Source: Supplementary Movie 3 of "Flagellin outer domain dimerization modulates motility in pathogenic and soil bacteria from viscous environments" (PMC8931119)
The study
The authors determine cryo-EM structures of flagellar filaments from several bacteria and test what the outer, surface-exposed domains of flagellin do in swimming, using mutants, motility assays and light microscopy.

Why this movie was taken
It shows an enterohaemorrhagic E. coli O157:H7 (EHEC) cell of the FF mutant, whose flagellin carries two substitutions (N319F, N323F) in an outer domain, chosen to disturb contacts between outer domains on the filament surface. Other movies show wild-type EHEC cells filmed in the same way. Flagella are labelled with Alexa Fluor 546 NHS ester, a dye that attaches to protein; the grey-scale signal is this dye. Live cells in diluted LB, laser scanning confocal microscope, single channel, one panel. Frames are 210 ms apart; 46 frames, so about 9.5 s in all. No clock or scale bar is visible in the frames supplied; the original pixel size was about 0.33 µm, but whether the file keeps it is not stated.

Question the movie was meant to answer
How do the cell and its flagellar filaments move, and do the filaments' shapes change over time?

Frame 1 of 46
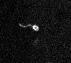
This EHEC cell swims by rotating flagellar filaments, helical tubes built from thousands of flagellin subunits. Each is turned by an ion-driven motor in the cell envelope through a flexible hook. In well-studied E. coli, counter-clockwise rotation gathers left-handed filaments into a bundle that pushes the cell; when a motor reverses, the torque can switch its filament to another helical form and the cell tumbles. The inner flagellin domains set these forms. The outer domains sit on the filament surface, and here two substitutions (N319F, N323F) were chosen to disturb contacts between them. The movie tests whether a filament altered this way keeps a stable helix under motor torque and still propels the cell.

At the start, the cell carries one visible wavy appendage from one end, extending several body widths and showing roughly one full wave, so the mutant flagellin still assembles into a long, curved filament. It could be a single filament or a tight bundle, which this resolution cannot separate. The dye reacts with protein amines, so it also marks the cell envelope, probably why the body appears as a bright rim around a darker centre. The appendage lies where a propelling bundle would trail, but one frame cannot show rotation, swimming or helical handedness.

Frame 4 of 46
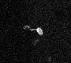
The cell is probably under motor torque but gains little ground. Its long axis swings through a large angle from one frame to the next (210 ms) and then back, far more than thermal rotation should give a body with a long filament attached. A rotating filament must be balanced by counter-rotation of the body, and a body held off the filament's axis wobbles, which fits this motion. The net shift, away from the appendage, is less than one body length in about 0.6 s. Well-studied E. coli runs at roughly ten body lengths per second, so this step is small enough for drift or diffusion to contribute.

The appendage stays attached and trailing, but its outline does not hold: the single wave becomes a dim zigzag, then a straighter stretch near the body with a curled far end. This could be a polymorphic change or loosening of a bundle, but a helix turning during a slow line scan, partly out of focus, could look similar.

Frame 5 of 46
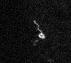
The filament, or tight bundle, makes a sharp turn and also pushes the body forward. The appendage sweeps by roughly 50° in 210 ms, clockwise as seen, while the body's projected axis changes by only about 15°, so most of the swing is of the filament about its base. The faint material nearby stays put, so this is not field drift. Thermal rotation of a long filament should give much less, so motor torque is probably driving the swing, with the flexible hook allowing it. In well-studied E. coli, tumbles change direction by about 60° on average (PMC8291660), so this angle alone would fit a tumble, but no reversal of a motor can be seen. Out-of-plane precession could also contribute, since the body now looks shorter, as if tipped toward the viewer.

The appendage remains attached over a similar projected length, but its curled far end has given way to a thin, shallow zigzag. A single frame's loss of the curl does not establish a polymorphic switch: rotation during scanning could also produce this. Body and tip both advance by about half a body length in the direction a trailing filament would push, so this step includes real propulsion as well as turning.

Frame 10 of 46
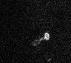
The motor or motors probably keep turning, but their torque mostly reorients the cell rather than propelling it. Over about 1 s the body shifts only about 0.6 body length, while its long axis swings back and forth between frames, by nearly 80° in the last 210 ms. In well-studied E. coli a run would cover about ten body lengths in this time. The body probably rolls and wobbles faster than the frames sample, so its true rate cannot be read.

The appendage first turns about 30° further in the same sense as before, then fades almost completely. It reappears dim, nearly vanishes again, and ends roughly 90° from its starting direction, on the other side, so its projected turning has reversed while it was faint. The fading most likely means it tipped out of focus, not that it detached, and a three-dimensional swing could reverse the projected sense without any reversal of the motor. It now leaves the body obliquely, so thrust would act off the body's axis and favour turning. Its frayed, looped end overlaps faint material already there, so a loosened bundle or changed helix is not established. Weak propulsion fits an unstable filament, but a single filament or surface contact could also explain it.

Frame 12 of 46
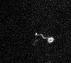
The cell is still turning, and the appendage now gives its best hint so far of rotation. First the body swings to lie more nearly in line with the appendage, which is seen as one smooth wave ending in a hook. Within the next 210 ms the appendage sweeps about 40–45°, clockwise as seen, and its bends reverse: it curves one way, then the opposite way, on leaving the body. A rigid helix turned by roughly half a turn would reverse the bends like this, though undersampling leaves rate and direction unknown.

The bends also look more closely spaced. The body now looks almost round, so it has probably tipped end-on, but the appendage keeps its full reach, so tilt of the filament alone does not explain the tighter wave; distortion of a turning helix by the line-by-line scan, or a change of form, could. The net shift is about 0.6 body length in 0.42 s, and body and tip both edge forward in the pushing direction, so thrust is present but weak.

The frayed end in the earlier note now looks more like overlap than a loosened bundle, because the appendage reappears as a single strand. The faint arc beside it lies where faint material has stayed since the start, so it is probably not a second filament of this cell.

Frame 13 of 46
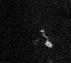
The cell makes another sharp turn, in the same clockwise sense as the last sweep, and it is mostly a pivot of the whole cell rather than propulsion. Body and appendage tip swing in opposite directions, turning the appendage by about 40° in 210 ms. The body moves roughly half its length, but the midpoint between body and tip shifts much less, about a quarter of a body length. Neither end stays fixed, so firm tethering at the body or tip is unlikely here, though weaker surface drag remains possible. Torque from an obliquely set, rotating filament probably drives the turn, and its repeated sense suggests a steady cause rather than random reorientation.

The body looks elongated again, supporting the idea that it had tipped nearly end-on. Its axis still lies off the appendage's, as in a wobbling cell. The appendage keeps a similar projected length and closely spaced bends, and its bright tip opens into a hook. Rotation or tilt of an unchanged helix could do this, so a polymorphic switch is not shown.

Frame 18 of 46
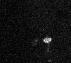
The cell turns over almost completely, so its rotating filament, or a tight bundle, now trails from the opposite side. The appendage first turns about 30° further in the clockwise sense and lines up with the body as one regular wave, then drops out of view within 210 ms. It returns as a short stub beside the body, then a faint thread, and finally a dim strand pointing nearly opposite to its earlier direction. These faint views step round counter-clockwise, so the projected sense of turning has reversed, as it did when the appendage faded earlier. It most likely tipped out of the confocal section as the cell rolled in three dimensions; viewing the sweep from the other side of a tilted cone could reverse its apparent sense, and a motor reversal is the other possibility. Loss of one filament and appearance of another cannot be excluded, but nothing visibly detaches.

The body shifts only about half its length in 1.05 s. After the flip it edges away from the re-emerging appendage, as weak pushing would produce, so the filament still pushes rather than pulls. The body again lies steeply across the appendage, so torque probably still goes mostly into turning. The filament is too dim here to judge its helical form.

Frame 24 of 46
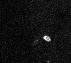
The cell keeps turning counter-clockwise, with body and appendage moving as one unit. Over about 0.6 s the appendage rotates by roughly 100° and the body by about 70° in the same sense, while the appendage stays attached near the same end of the body, at a steep angle to it. Thrust at that angle would act largely across the body and favour turning, so motor torque probably drives this pivot. The body also slides about half its length away from the appendage by the time the appendage is lost from view, so weak pushing continues during the turn.

The appendage is first kinked near the body, then gently wavy, then a short straight stretch. Its visible length also shrinks, so a helix rotating and tilting out of the section explains this as well as a polymorphic change would. It then drops from view for about 0.6 s while the body rocks by tens of degrees between frames. The motor or motors probably still turn, although a hidden filament cannot confirm it.

During that hidden spell the body drifts back, ending about a quarter of its length from where it began. The brief push therefore did not become a run.

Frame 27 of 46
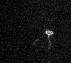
The cell now gets a brief push from its re-emerging appendage, while its body still wobbles strongly. The appendage returns as a stub beside the body, then as a faint trailing strand, and finally as a wavy thread nearly two body lengths long. The body meanwhile moves away from it by roughly two-thirds of a body length over the last 0.42 s. The separate faint arc stays near its place, so this is not field drift. Weak thrust fits, but the shift remains slow beside a normal *E. coli* run.

In the last 210 ms the body swings from nearly parallel to almost perpendicular to the appendage, whose direction barely changes. The flexible hook probably lets the counter-rotating body swing about a steadier filament axis. The appendage now emerges from mid-body, so the end attachment noted earlier may partly reflect projection. Its shallow wave shows a filament that survived the turning, but its dim, broken outline cannot establish a new helical form.

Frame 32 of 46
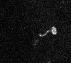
The cell turns back on itself, probably under motor torque, with filament and body swinging together. The appendage nearly disappears, then returns about 80° from its earlier direction. It next sweeps steadily back through roughly 160° in 0.63 s. The body shifts the opposite way to the appendage tip, so this last sweep is mostly a pivot about a point between them. The net body shift is only about two-thirds of its length in 1.05 s, so the brief push did not become a run.

The appendage repeatedly leaves the body's flank, so a side-mounted filament or bundle now looks more likely than the end attachment suggested at first. Thrust from the flank would favour turning.

The appendage shows one smooth wave with a hooked tip, then a finer zigzag, then a dim arc, before a similar broad wave returns. A rotating, tilting helix could do this. A brief, reversible change of form remains possible, but no lasting switch is evident.

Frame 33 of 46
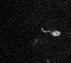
The cell pivots again, but body and filament also gain a little ground together. In 210 ms the appendage turns by about 35° while the body's long axis swings by roughly 75°, from steeply across the appendage to nearly in line with it. The body probably wobbles about the filament through the flexible hook as it counter-rotates. Body and tip move in opposite directions sideways, as in a pivot, yet both advance about a quarter of a body length in the direction a trailing filament would push. Weak thrust fits, but one step this small could include drift or diffusion.

The appendage now meets the body near one pole, so the side-mounted attachment favoured in the last note is less secure.

Its broad wave has given way to closer bends and a sharply upturned tip, at a similar projected length. A change of helical form is possible, but rotation during the scan remains enough to explain it.

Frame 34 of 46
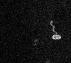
The filament swings on its base more than the projected body turns. In 210 ms the appendage pivots by about 55°, from nearly in line with the body to steeply across it, while the body's long axis hardly changes direction. This continues the clockwise sense of the last sweeps. Earlier turns often carried body and filament together. A flexible hook would allow this relative swing, probably as the motor keeps turning, although the body may also have rolled about its long axis or wobbled through a larger angle unseen between frames.

The appendage now leaves the middle of the flank, again favouring side attachment; last note's polar contact was probably projection. The body shifts about 0.4 body length. Sideways, body and tip move oppositely, as in a pivot, but both also advance about 0.2–0.3 body length in the direction a trailing filament would push, so the weak thrust of the last interval continues.

The filament keeps a similar projected length, closely spaced bends and a hooked tip. This weakens the case for a rapid change of helical form over this interval, though it cannot identify the form.

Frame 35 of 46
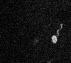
The cell goes on turning in the same clockwise sense, with body and filament swinging by different amounts while both gain a little ground. In 210 ms the appendage sweeps a further 45°, while the body's long axis turns by roughly 80–90°, from steeply across the appendage to much nearer its line. The last interval showed the reverse, with a swinging filament and a nearly steady body, so the two probably wobble about each other through the flexible hook under motor torque. Body and tip move in opposite directions sideways, as in a pivot, yet both shift about a quarter of a body length in the direction a trailing filament would push. The body's own path also bends round clockwise, so the cell is swimming slowly in a tight curve rather than pivoting at random. A thrust set off the body's axis would do this; swimming close to a surface could add to it.

The appendage now leaves the body's shoulder, close to one pole, so the attachment site remains unsettled between pole and flank.

The filament keeps its closely spaced bends and a similar reach. Its bends now look roughly mirrored and it fades midway, as a rotating helix partly out of focus could, so no change of form is needed.

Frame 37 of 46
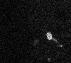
The cell turns in one continuous sweep, probably under motor torque. In 0.42 s the appendage swings about 45°, then nearly 60° further in the same sense. The body's long axis steps by roughly 80–90° in each frame interval. If both steps run the same way as the appendage, the body nearly reverses end for end and the appendage stays near one pole throughout. That reading favours the near-polar attachment over the flank, though a hidden swing back cannot be excluded.

Body and tip also advance together by about 0.6 body length in the direction a trailing filament would push, while a faint neighbouring patch stays nearly still. Weak thrust fits again, still far below a normal run.

The filament's closely spaced bends give way to one broad arch, then a nearly straight stretch and a bright tip beyond a dim gap, with similar reach. A rigid helix merely spinning should keep its bend spacing, so a change of form is possible; scan distortion and defocus remain alternatives.

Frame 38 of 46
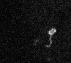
The cell turns this time almost as one unit, probably under motor torque. In 210 ms the filament, or tight bundle, and the body's long axis both swing by roughly 70°, keeping nearly the same angle between them. If that is one direct turn, the appendage has stayed at the same pole, which again favours near-polar attachment. Its oblique exit would set thrust off the body's axis and help turn the cell.

Body and tip move in opposite directions sideways, as in a pivot, yet both also advance about half a body length in the direction a trailing filament would push, while the faint neighbouring patch stays put. Weak thrust has therefore probably continued from the last interval, although the cell keeps changing direction.

The filament reappears as a continuous strand with a gentle double bend and a hooked tip, at similar reach. The straight, gapped outline in the last note was therefore not lasting; defocus or scan distortion suffices, though a brief reversible change of form cannot be excluded.

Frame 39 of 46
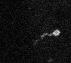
The filament, or tight bundle, swings on its base while the body's projected axis turns much less. In 210 ms the appendage sweeps about 50–60°, again clockwise, from steeply across the body to closer to its line, while the body's axis turns only about 20°, unlike the last interval, when both turned together. A flexible hook under motor torque would allow this. The body also looks shorter and rounder, so it has probably tipped or rolled, and some of the relative swing may be hidden rotation of the body.

The appendage still leaves near the same end of the body, which modestly favours near-polar attachment. Sideways, body and tip move oppositely, as in a pivot. Both also advance about a quarter of a body length in the pushing direction, so any thrust remains weak.

The gentle double bend becomes a finer, broken zigzag at similar reach, much like the closely spaced bends seen earlier. Tilt alone would probably shorten the filament, so a reversible change of form is possible. Rotation during the scan, with the filament now lying differently across the scan lines, could produce the same outline.

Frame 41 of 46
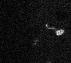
The cell keeps edging forward under weak thrust, still wobbling strongly about its filament, or tight bundle. Body and tip both shift roughly 0.4–0.5 body length in 0.42 s in the direction a trailing filament would push, or about one body length per second. In the first 210 ms the filament barely changes direction while the body lengthens and lies steeply across it, which fits a body that had been tipped. In the next, the filament sweeps about 40°, body and tip move oppositely sideways, and the body axis swings by roughly 80°, a pivot probably driven by motor torque.

The filament seems to leave mid-flank, then the near end, so the near-polar attachment favoured recently is again unsettled.

The zigzag opens into a smooth double bend, then a straight stretch kinked to a bright tip, resembling the outline four frames earlier. Recurring shapes fit rotation during scanning or reversible changes of form, not a lasting switch. The faint material beyond the tip stays put as the filament swings, so it is not the filament's far end.

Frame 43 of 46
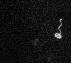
The cell makes a smooth turn, with body and filament, or tight bundle, rotating in the same clockwise sense, probably under motor torque. Over 0.42 s the filament sweeps about 70° (roughly 45°, then 30°), while the body's long axis turns by about 35–45°. In the first step the filament does nearly all the turning; in the second the two turn together and keep the steep angle between them. The body and tip move in opposite directions sideways, as in a pivot. The body advances only about 0.2 body length per frame interval in the pushing direction, and the tip no more than that, so the weak thrust of the last interval has not grown.

The filament's base seems to pass from near one end to mid-flank, then to the opposite shoulder. Body rolling could shift it this way, so a flank site fits somewhat better than a polar one here.

The straight, kinked outline becomes a double bend, then a sharper zigzag with a hooked tip, at similar reach. Because the filament has also turned across the field, scan distortion of a rotating helix remains as plausible as a reversible change of form.

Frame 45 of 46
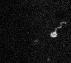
The cell turns again without gaining ground. Its filament, or tight bundle, leaves view and returns, most likely because motor torque rolls the cell in three dimensions. The body stays almost in place while its long axis swings by roughly 80–90° in 210 ms, and the appendage vanishes. It is back one frame later, about 35° from its earlier direction and with similar reach, so detachment is very unlikely and tipping out of the section is more plausible. The body looked elongated, so roughly in plane, while the filament was hidden. This suggests a steep angle between them, which modestly favours flank attachment, although a bent hook near a pole could also allow it.

Over 0.42 s, body and tip move in opposite directions, with almost no net advance the way a trailing filament would push, so the weak thrust has faded.

The filament returns as a stepped zigzag with a hooked tip and bend spacing similar to before, so no lasting change of helical form is evident.

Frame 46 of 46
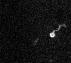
The cell barely turns in this last 210 ms, but its body probably tips onto its end while the filament, or tight bundle, stays nearly in plane. The body now appears as a small, round ring, its labelled envelope around a darker centre, while the filament keeps almost its full reach and swings only about 10–15°. Two frames ago the reverse held: an elongated body and a hidden filament. Both views fit a filament set steeply to the body's long axis, on the flank or through a bent hook near a pole. Thrust at that angle would mostly turn the cell. Body and tip advance only about 0.15 body length in the pushing direction, too little on its own to distinguish weak thrust from drift.

The filament keeps similar stepped bends and a hooked tip, so its form probably held over this interval. Across the movie, the mutant filament stays attached and almost always moves the body away from itself, so its thrust is weak but steady in direction; much of it is spent in tight turning. Reversible shape changes remain possible; blaming the substitutions requires comparison with wild type.

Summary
Motors in the cell envelope turn flagellin filaments through flexible hooks. A stable rotating helix pushes water backward, and the body counter-rotates. In this FF mutant, one long appendage (a single filament or tight bundle) probably turns throughout. It pushes weakly but steadily: wherever it can be followed, the body moves away from it in about nine intervals out of ten, at roughly one body length per second. Most of this is lost to turning. From 0 to 2.5 s the cell ends about two and a half body lengths from its start. From 2.7 to 4.8 s the appendage drops from view, returns dim, and sweeps counter-clockwise with the body before it is lost again. After a brief push at about 5.5 s it sweeps on counter-clockwise, becoming bright again by about 5.9 s, and then reverses. From 5.9 to 8.8 s it sweeps clockwise through about 1¾ turns, with one brief pause, while the body runs round loops only about one body length across. By 9.45 s the turning slows and the body appears end-on. Net displacement is only about 2.2 body lengths in 9.45 s. Faint nearby material stays put, so the field did not drift.

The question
Partly answered. The cell wobbles, turns tightly and makes little progress, while the filament stays attached and keeps pushing (frames 4–14, 16–21, 29–46). Frames 210 ms apart hide the rotation rate and direction. The projected shape clearly changes: one broad wave (frames 1, 29, 32), closer bends (frames 14, 34, 35, 43), a broad bend with a hook (frame 38), and a stepped zigzag (frame 46). These outlines recur with the direction in which the filament points. Bends are about 0.9 body length apart when it points toward one edge of the field, and usually 1–1.25 when it lies crosswise or points the other way. A helix turning while the image is scanned line by line would be compressed or stretched like this, so rotation of one form probably explains much of the change. If the file keeps its 0.33 µm pixels, the wave repeats about every 3 µm, near the 3.0 µm pitch of normal K-12 filaments and unlike the 1.3 µm curly form (PMC7522084). Brief polymorphic changes are not excluded, and no lasting switch is evident.

In the companion movies, a wild-type cell with two filaments, filmed the same way, travels about eleven body lengths in 6.3 s; this cell never exceeds about 2.3 in the same time. The wild-type filaments are annotated with several different waveforms. However, some FF cells swim at 7–15 body lengths per second in phase contrast, in the range of the fastest wild-type cell tracked (about 10). The slow progress here therefore cannot be assigned to N319F/N323F from one cell.

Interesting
1. The filament often leaves the body steeply, and the two can swing independently (frames 34, 39, 44–46). A flank site or strongly bent hook could divert thrust into turning. Moderate confidence in the steep angle, low in its cause. Fast three-dimensional imaging with labelled hooks would test this.

2. Only one appendage is ever clear, although E. coli usually carries several flagella. This could be a tight bundle, or a lone filament that cannot balance its own turning torque. High confidence that one is seen, low in which it is. Electron microscopy counts, and comparison with one-filament wild-type cells, would distinguish them.

3. The projected turning is clockwise whenever the filament is bright, and counter-clockwise while it is mostly dim or out of focus (frames 7–10, 16–21, 26–29), yet it still pushes in both. High confidence in the pattern. One reading is a tilted, three-dimensional sweep seen from its two sides; another is motor reversal with a change of handedness. E. coli also circles clockwise near solid surfaces (PMC4438609), but normally on far wider circles, so a wall alone is unlikely to explain loops this tight. Step size does not fall over the movie, so light damage to the motors is not supported. High-speed imaging at known height above the glass would separate these.

